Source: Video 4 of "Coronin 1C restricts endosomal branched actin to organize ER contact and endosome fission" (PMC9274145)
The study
The authors film live cultured mammalian cells to follow branched actin and its regulators on late endosomes, where cargo to be recycled is gathered into a bud that can separate from the main endosome body (the vacuole). They ask what the actin-regulating protein coronin 1C (COR1C) does in this process.

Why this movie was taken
It is part of the basic description of where actin-related proteins sit on budding endosomes, in cells without any knockdown. A COS-7 cell was transfected with GFP-Rab7, marking late endosomes (shown in magenta), and COR1C-Halo, marking COR1C (shown in green); overlap looks white. Single panel, a magnified region of one cell, live spinning disk confocal, one image every 2 s, played at 2 frames per second. Many file frames are repeats, and the authors pause the movie and add arrows at points of interest. Scale bar 1 µm. No clock is printed.

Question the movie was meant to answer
Where is COR1C relative to a late endosome and its bud, and how does its distribution change over time, if at all?

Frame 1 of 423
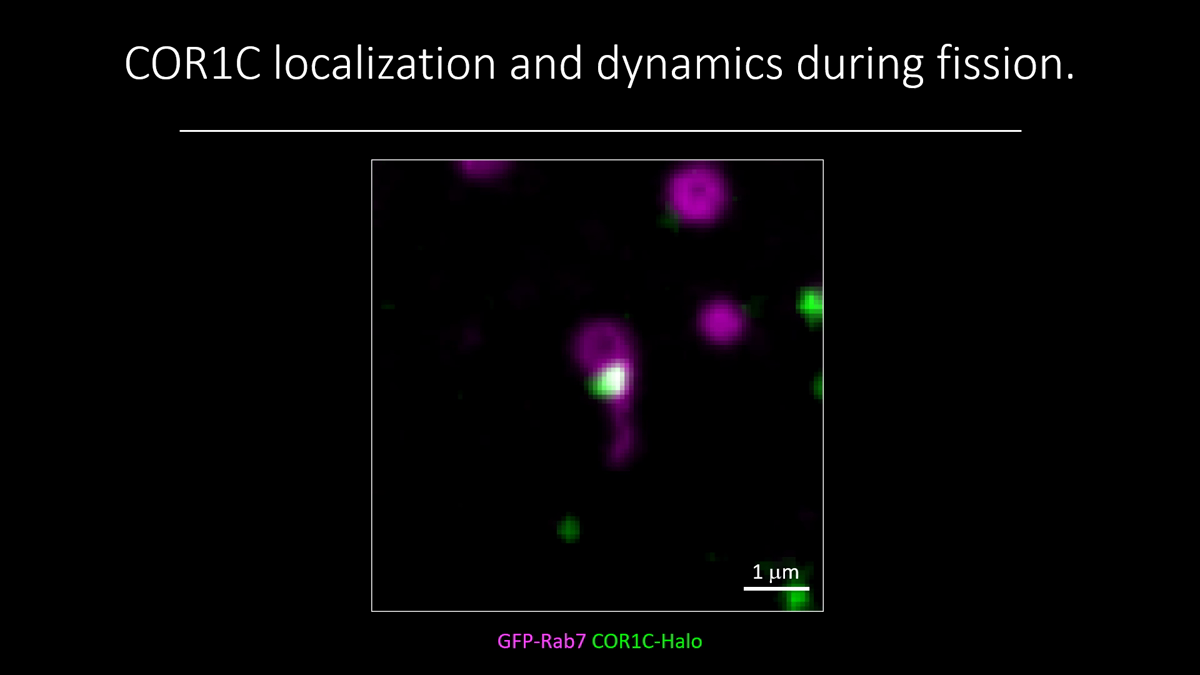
A late endosome in this COS-7 cell has already sorted part of its membrane into a bud: the Rab7-labelled vacuole, about 1 µm across with a dimmer lumen, continues into a tubule roughly 1 µm long. Late endosomes keep material bound for degradation in the vacuole, while cargo to be recycled, such as receptors, is gathered into buds that can be cut off and carried away. From other work, the WASH complex activates Arp2/3 on endosomes to build branched actin, which helps shape and stabilise the bud domain. Coronins bind actin filaments and Arp2/3 and can promote branch turnover, so COR1C could control how long such a patch lasts. Actin itself is unlabelled here.

COR1C is concentrated in one compact patch where the tubule leaves the vacuole, overlapping Rab7 and extending slightly to one side, as expected for a protein on a cytoplasmic actin patch rather than spread through the membrane. The rest of the vacuole and the distal tubule carry little detectable COR1C. Neighbouring round endosomes show only faint COR1C nearby, and some COR1C spots lack Rab7, perhaps marking actin on other structures. Rab7 still runs continuously from vacuole to bud, so there is no sign of fission yet; the test is whether COR1C stays at this neck.

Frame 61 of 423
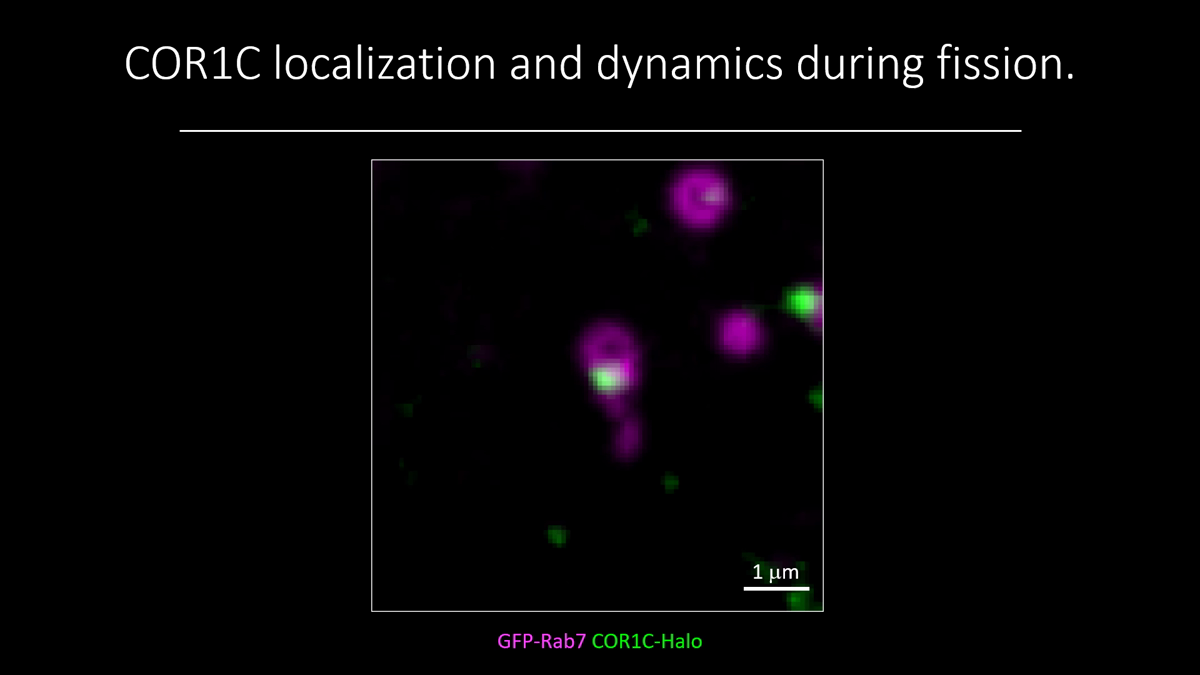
The late endosome keeps its COR1C patch at the base of the bud while the bud itself changes shape, so COR1C is holding a position there rather than passing through. The patch dims and rounds up from its elongated form, its strongest part now lying against the vacuole beside the tubule's exit. Filament turnover within a persistent actin patch could do this, as could the patch tilting slightly out of focus. COR1C has not spread along the tubule.

The bud shortens slightly and its distal part looks fuller, set off from the vacuole by a thinner, dimmer stretch just beyond the patch. That could be early constriction, but Rab7 still bridges it, so the bud remains attached.

The larger neighbouring endosome carries a faint COR1C spot that appears at different places on it, perhaps a small mobile patch. The bright COR1C spot at the field's edge now adjoins Rab7 membrane coming into view, so at least that spot, which earlier seemed to lack Rab7, may belong to a late endosome.

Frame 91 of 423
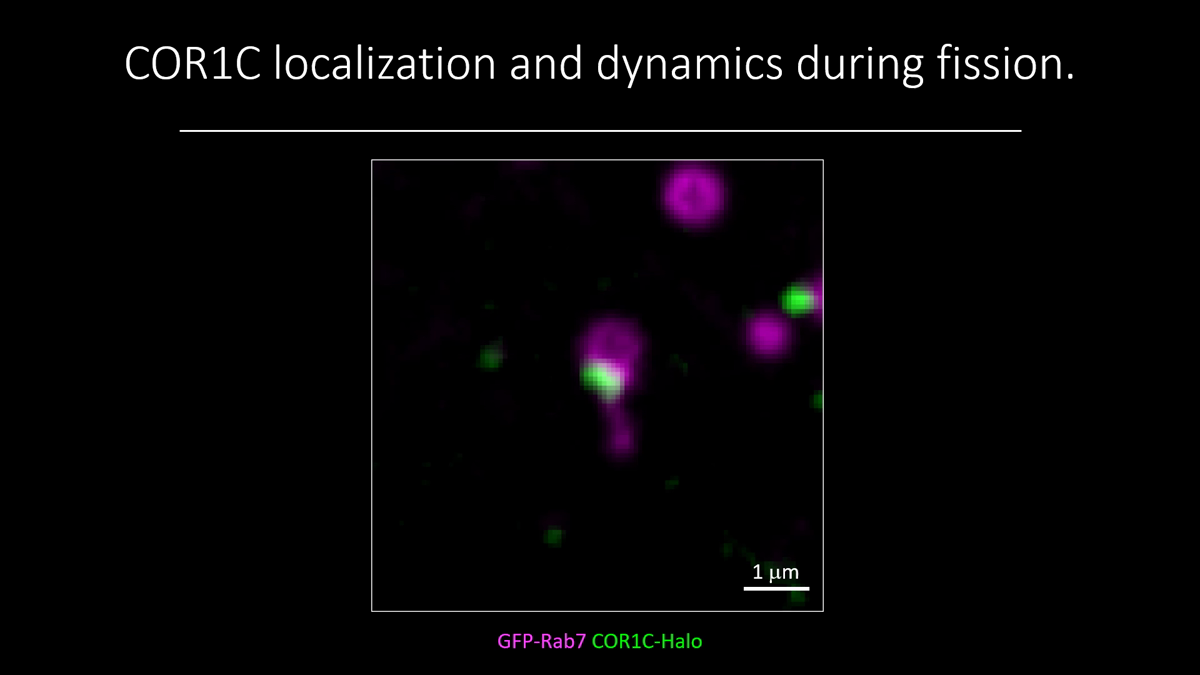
The late endosome keeps COR1C at the base of its bud while the patch changes shape in place. It lengthens again into a short bar, running from the cytoplasm beside the vacuole to where the tubule leaves, so the earlier rounding and dimming was reversible and not the start of disassembly. A persistent actin patch whose filaments are continually replaced would probably behave this way, though tilting of the endosome could contribute. COR1C still does not extend along the tubule.

The bud stays attached: Rab7 runs from the vacuole through a thin, dim stretch beyond the patch to a fuller tip. That stretch evened out and then narrowed again, which suggests a flexible tubule and weakens the idea of steady constriction.

The larger neighbouring endosome has lost its faint COR1C spot, so that association was brief. By contrast, the bright COR1C spot at the field's edge remains against its Rab7 membrane, a second example of stable association.

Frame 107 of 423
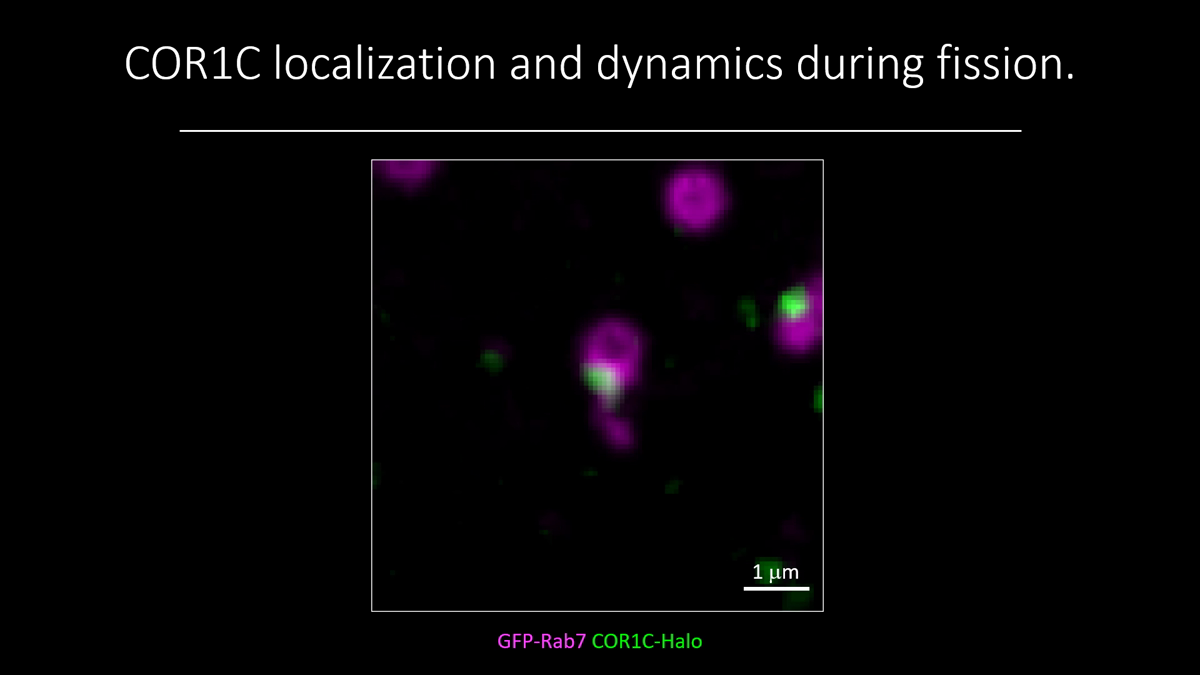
The late endosome still holds COR1C at the base of its bud while the bud bends and shortens within about 2 s. The part of the tubule nearest the vacuole now bows to one side, and the distal part slants back the other way as a thicker, sausage-shaped end. A flexible tubule pulled or buckled by forces along its length, perhaps from motors or actin, could do this.

The COR1C patch loses about 30% of its signal but now follows the neck, tapering from the vacuole's side to where the bud begins. COR1C therefore lies along the neck without coating the bud. The dimming is within the range it has recovered from before. Rab7 runs through the neck as strongly as in the earlier images, at roughly two thirds of the bud's own peak, so the bud is still plainly attached and only its distal end has become fuller.

The small round endosome nearby has moved against the edge endosome, with the bright COR1C spot at their junction. Which of the two carries it is now unclear, though its earlier contact favours the edge endosome.

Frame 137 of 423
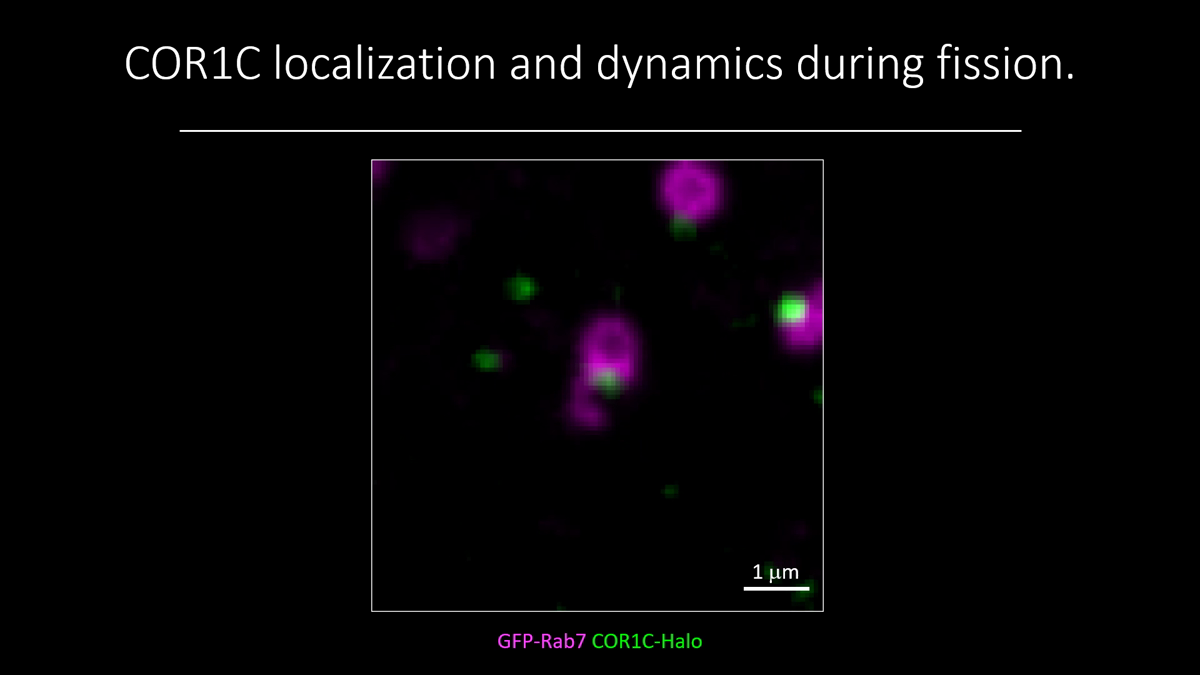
The late endosome's bud swings around its attachment while the COR1C patch at its base shrinks. Over two images, about 4 s, the bud moves to the other side of the patch and becomes a short, bent, thicker lobe. Motor pulling or passive swivelling of a flexible tubule could do this, as could rotation of the whole endosome.

Rab7 links vacuole and bud along the side of the patch, at nearly three quarters of the bud's own brightness, so the bud is still firmly attached. This qualifies my last note: COR1C now lies in the angle between vacuole and bud, beside the neck rather than along it. The patch brightens briefly at its centre as it narrows, then fades, ending with less than half the signal it had 4 s earlier, its lowest so far. The vacuole's Rab7 and the edge endosome's COR1C hold steady, so this is probably local filament loss or a tilt of the patch rather than a general focus change. COR1C does not spread along the bud.

The larger neighbouring endosome regains a faint COR1C spot on its rim, supporting intermittent association there, while the edge endosome keeps its bright one. Another COR1C spot appears without clear Rab7, so not every spot can be assigned to a late endosome.

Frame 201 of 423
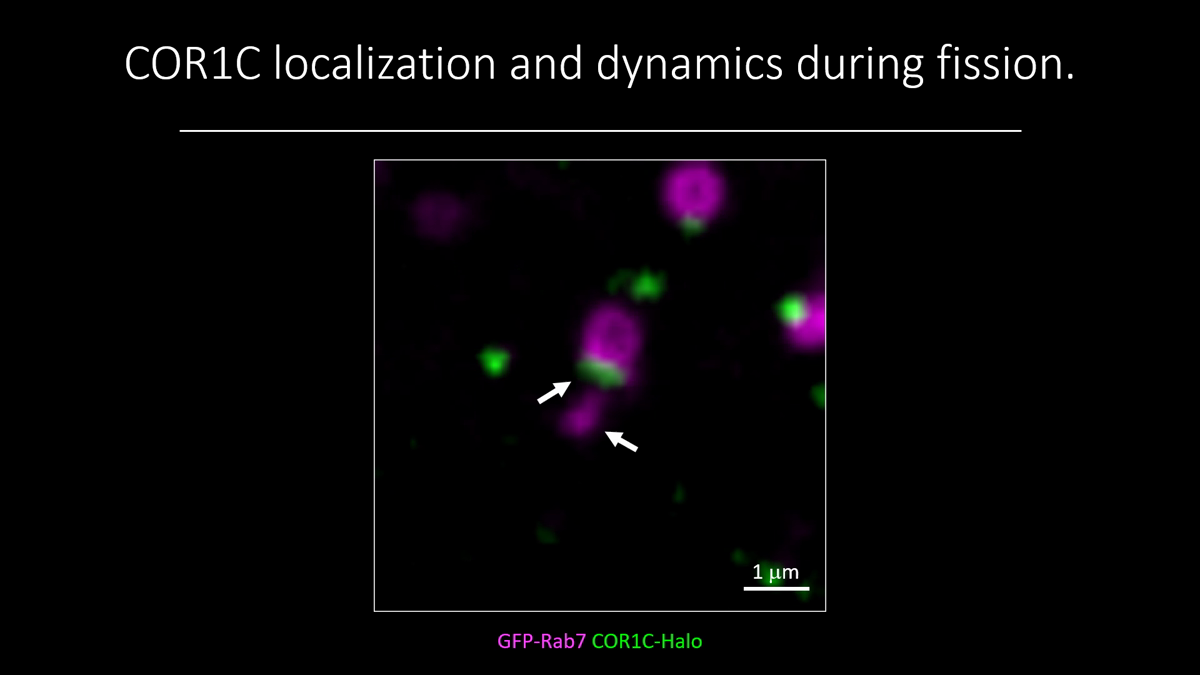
The late endosome's bud appears to be separating: in what is probably a single 2 s step the Rab7 link to the vacuole drops from nearly three quarters of the bud's own brightness to about a quarter. That faint remainder is about what two closed compartments roughly 0.1 µm apart would give through optical blur, so this is the first image compatible with fission, and the authors' paired arrows mark the neck and the bud separately here. A thin connection could still hide in it, since the bud's taper points at the vacuole and nearly reaches it.

COR1C is now spread across the base of the bud. The shrunken patch has become a bar roughly 0.8 µm long, with nearly twice the signal, capping the end of the vacuole that faces the bud. Local actin assembly recruiting more COR1C could do this, or the endosome may have turned an elongated patch side-on. Some COR1C spots away from Rab7 also brighten, though those on the two neighbouring endosomes do not. The bud remains free of detectable COR1C.

The larger neighbouring endosome keeps its rim spot. A COR1C cluster sits just off the vacuole's opposite end without clear Rab7 overlap, so it may be unrelated.

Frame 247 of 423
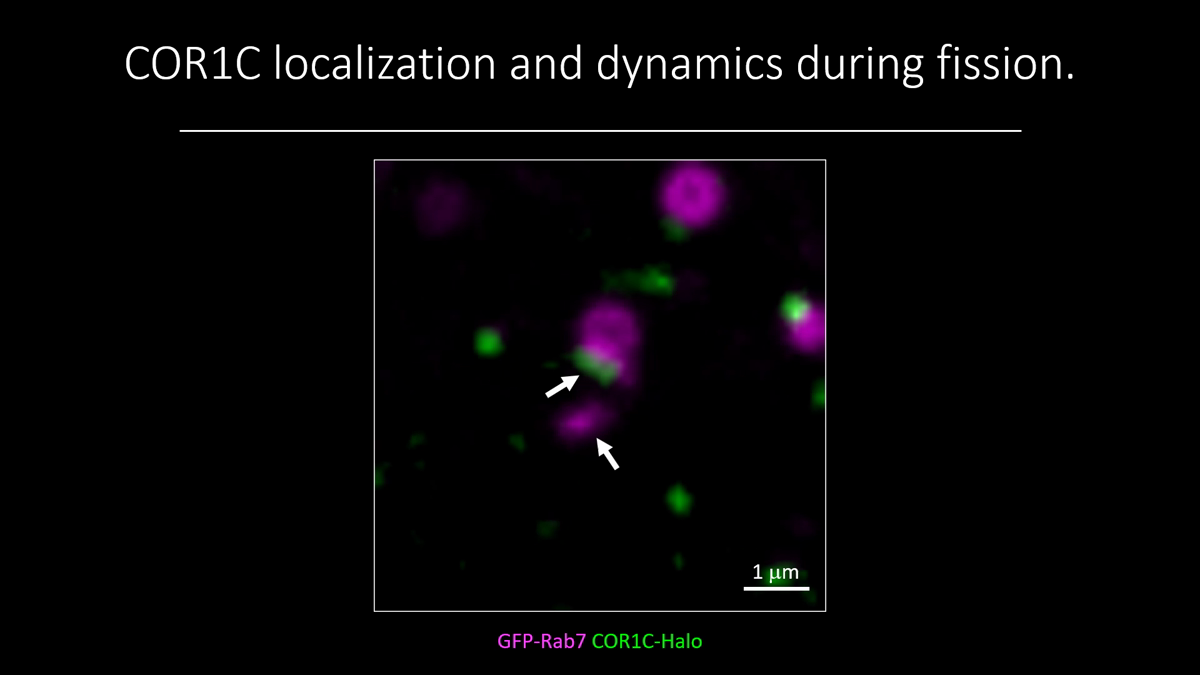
The late endosome now appears to have cut off its bud, and COR1C stays with the vacuole. In the next image, probably 2 s later, a Rab7-poor gap of about 0.3 µm lies between vacuole and bud, and the Rab7 left in it has halved again to about a tenth of the bud's brightness. The bud has also turned by roughly 25° and no longer points its taper at the COR1C bar, as a freed or barely tethered compartment could.

COR1C still caps the vacuole as a bar of similar length, slightly dimmer, and none is detectable on the bud. COR1C was therefore present up to the apparent break and was not carried off with the bud. Its actin patch may mark or organise the fission site, though position alone does not show that it drives the cut.

A faint Rab7 shoulder persists on the vacuole beside the bar, and a thin tether from it could escape detection. Independent movement of the bud would settle this.

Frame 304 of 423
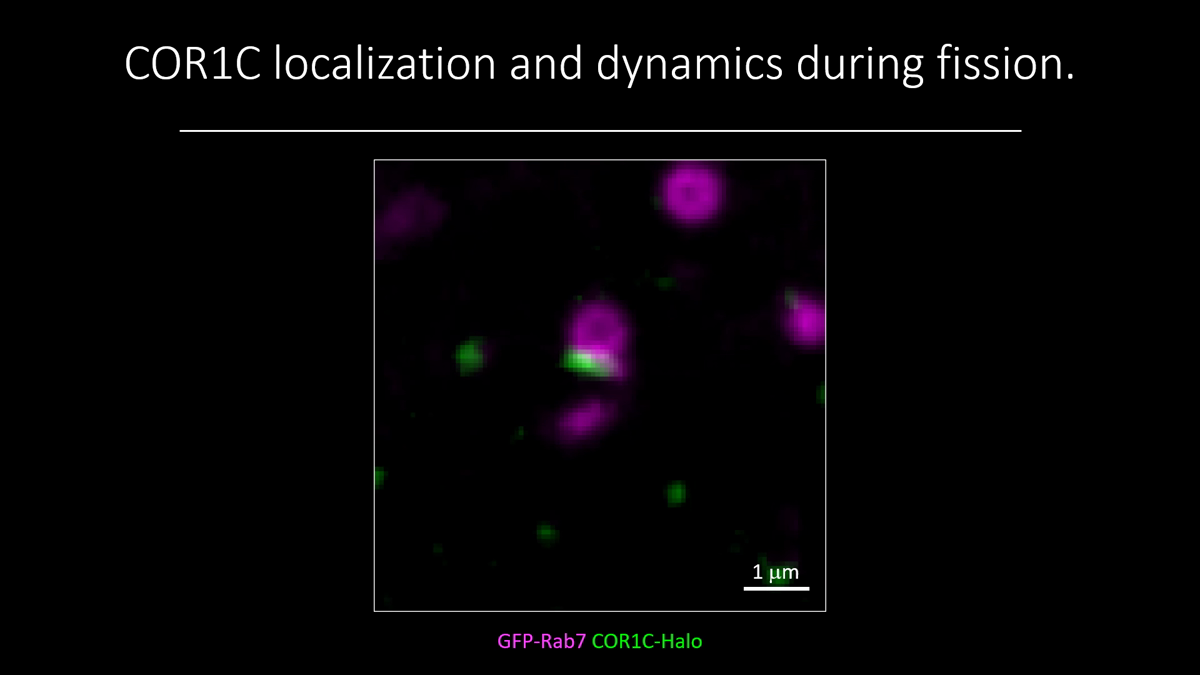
The late endosome strengthens the COR1C patch on its vacuole after the apparent break, while the bud lingers beside it. Over two images, about 4 s, the COR1C bar gains some 60% in signal and turns across the end of the vacuole, with its strongest part on the side away from the Rab7 shoulder. COR1C elsewhere fades over the same images, so a general shift in focus is unlikely. Renewed branched-actin assembly could be recruiting COR1C here, though rotation of the patch may add to the brightening. If the bud is already cut, patch assembly does not stop at once with fission.

The bud lies slightly closer to the vacuole than before, with a gap of about 0.25 µm, and points one end toward the shoulder. The trace of Rab7 in between stays near a seventh of the bud's brightness, close to what blur alone gives across so narrow a gap. It therefore neither shows a tether nor excludes one, and a cut bud that has not yet been carried off remains the simpler reading.

The edge endosome nearly loses its bright COR1C spot, so that association was long-lived but not permanent. The larger neighbour again loses its rim spot.

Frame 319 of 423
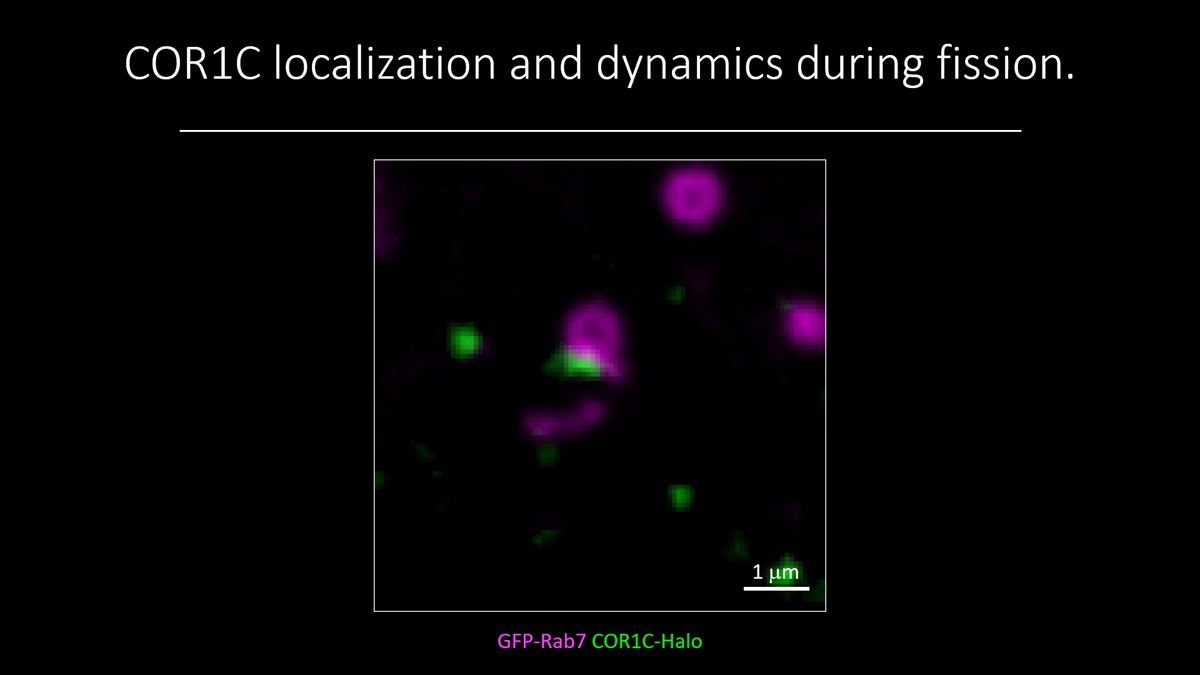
The late endosome's bud stretches into a thin, curved tubule about 1.2 µm long while COR1C stays with the vacuole. The bud's far end has moved outward, but its near end remains close to the vacuole's Rab7 shoulder, as if one end were pulled while the other was held. A motor pulling against a fine tether could do this, though a cut bud unrolling or tilting into the focal plane would look similar. The trace of Rab7 that linked bud and shoulder is no longer clear, which favours separation, but the whole bud is also dimmer, so a thin link could be missed.

COR1C's brightest part has shifted along the vacuole's end toward the shoulder, with a fainter tail reaching into the cytoplasm, probably as the actin patch remodels or turns. A weak COR1C signal touches the bud's far end beside a separate spot. It is too faint to distinguish recruitment from chance overlap, and the bud's near end remains free of detectable COR1C.

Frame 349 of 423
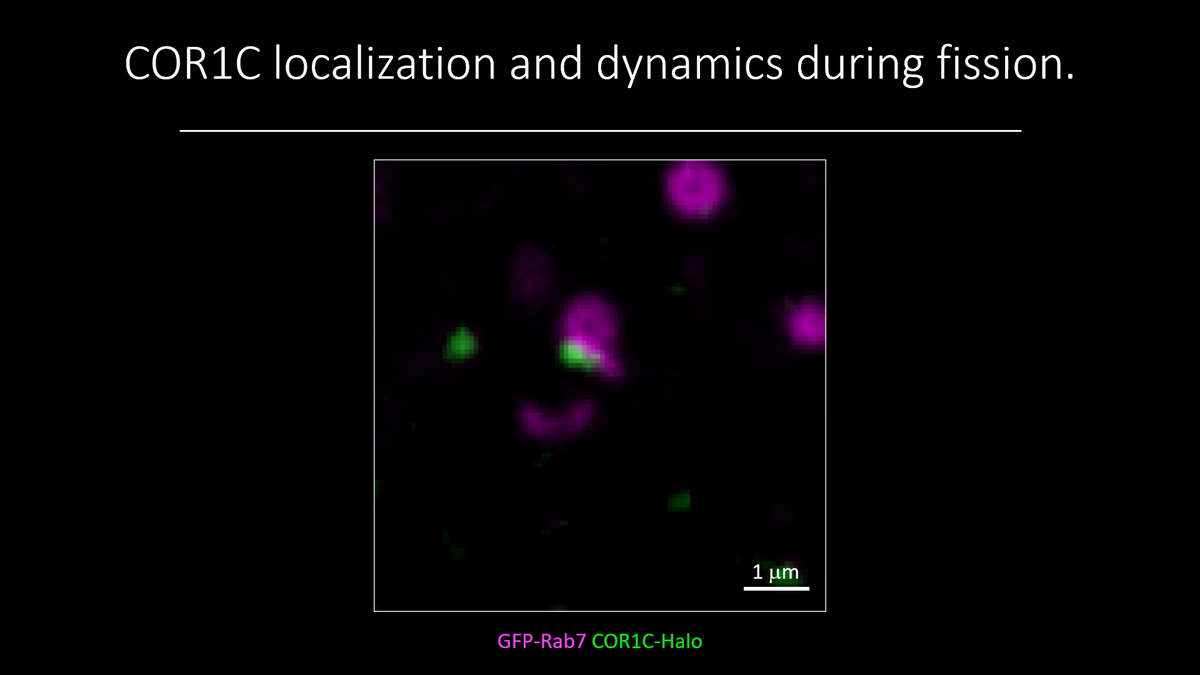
The late endosome's bud folds into a shallow U, with both ends curving toward the vacuole, and it now looks cut off but still lingers nearby. A tubule pulled outward against a tether should stay straight, so this relaxed bend weakens my earlier tether-under-tension idea. No Rab7 bridges the gap to the vacuole's shoulder, which is slightly wider than before. The shoulder persists as a short, pointed projection, perhaps the neck's stump after fission, though a tether too thin to detect, or one out of focus, remains possible.

COR1C stays with the vacuole: the patch loses its cytoplasmic tail and draws into a compact spot that continues along the base of the shoulder. Filament disassembly at the patch's outer edge could do this, as could rotation of the patch. The weak COR1C at the bud's far end has gone, so that contact was probably chance overlap, and the whole bud is again free of detectable COR1C.

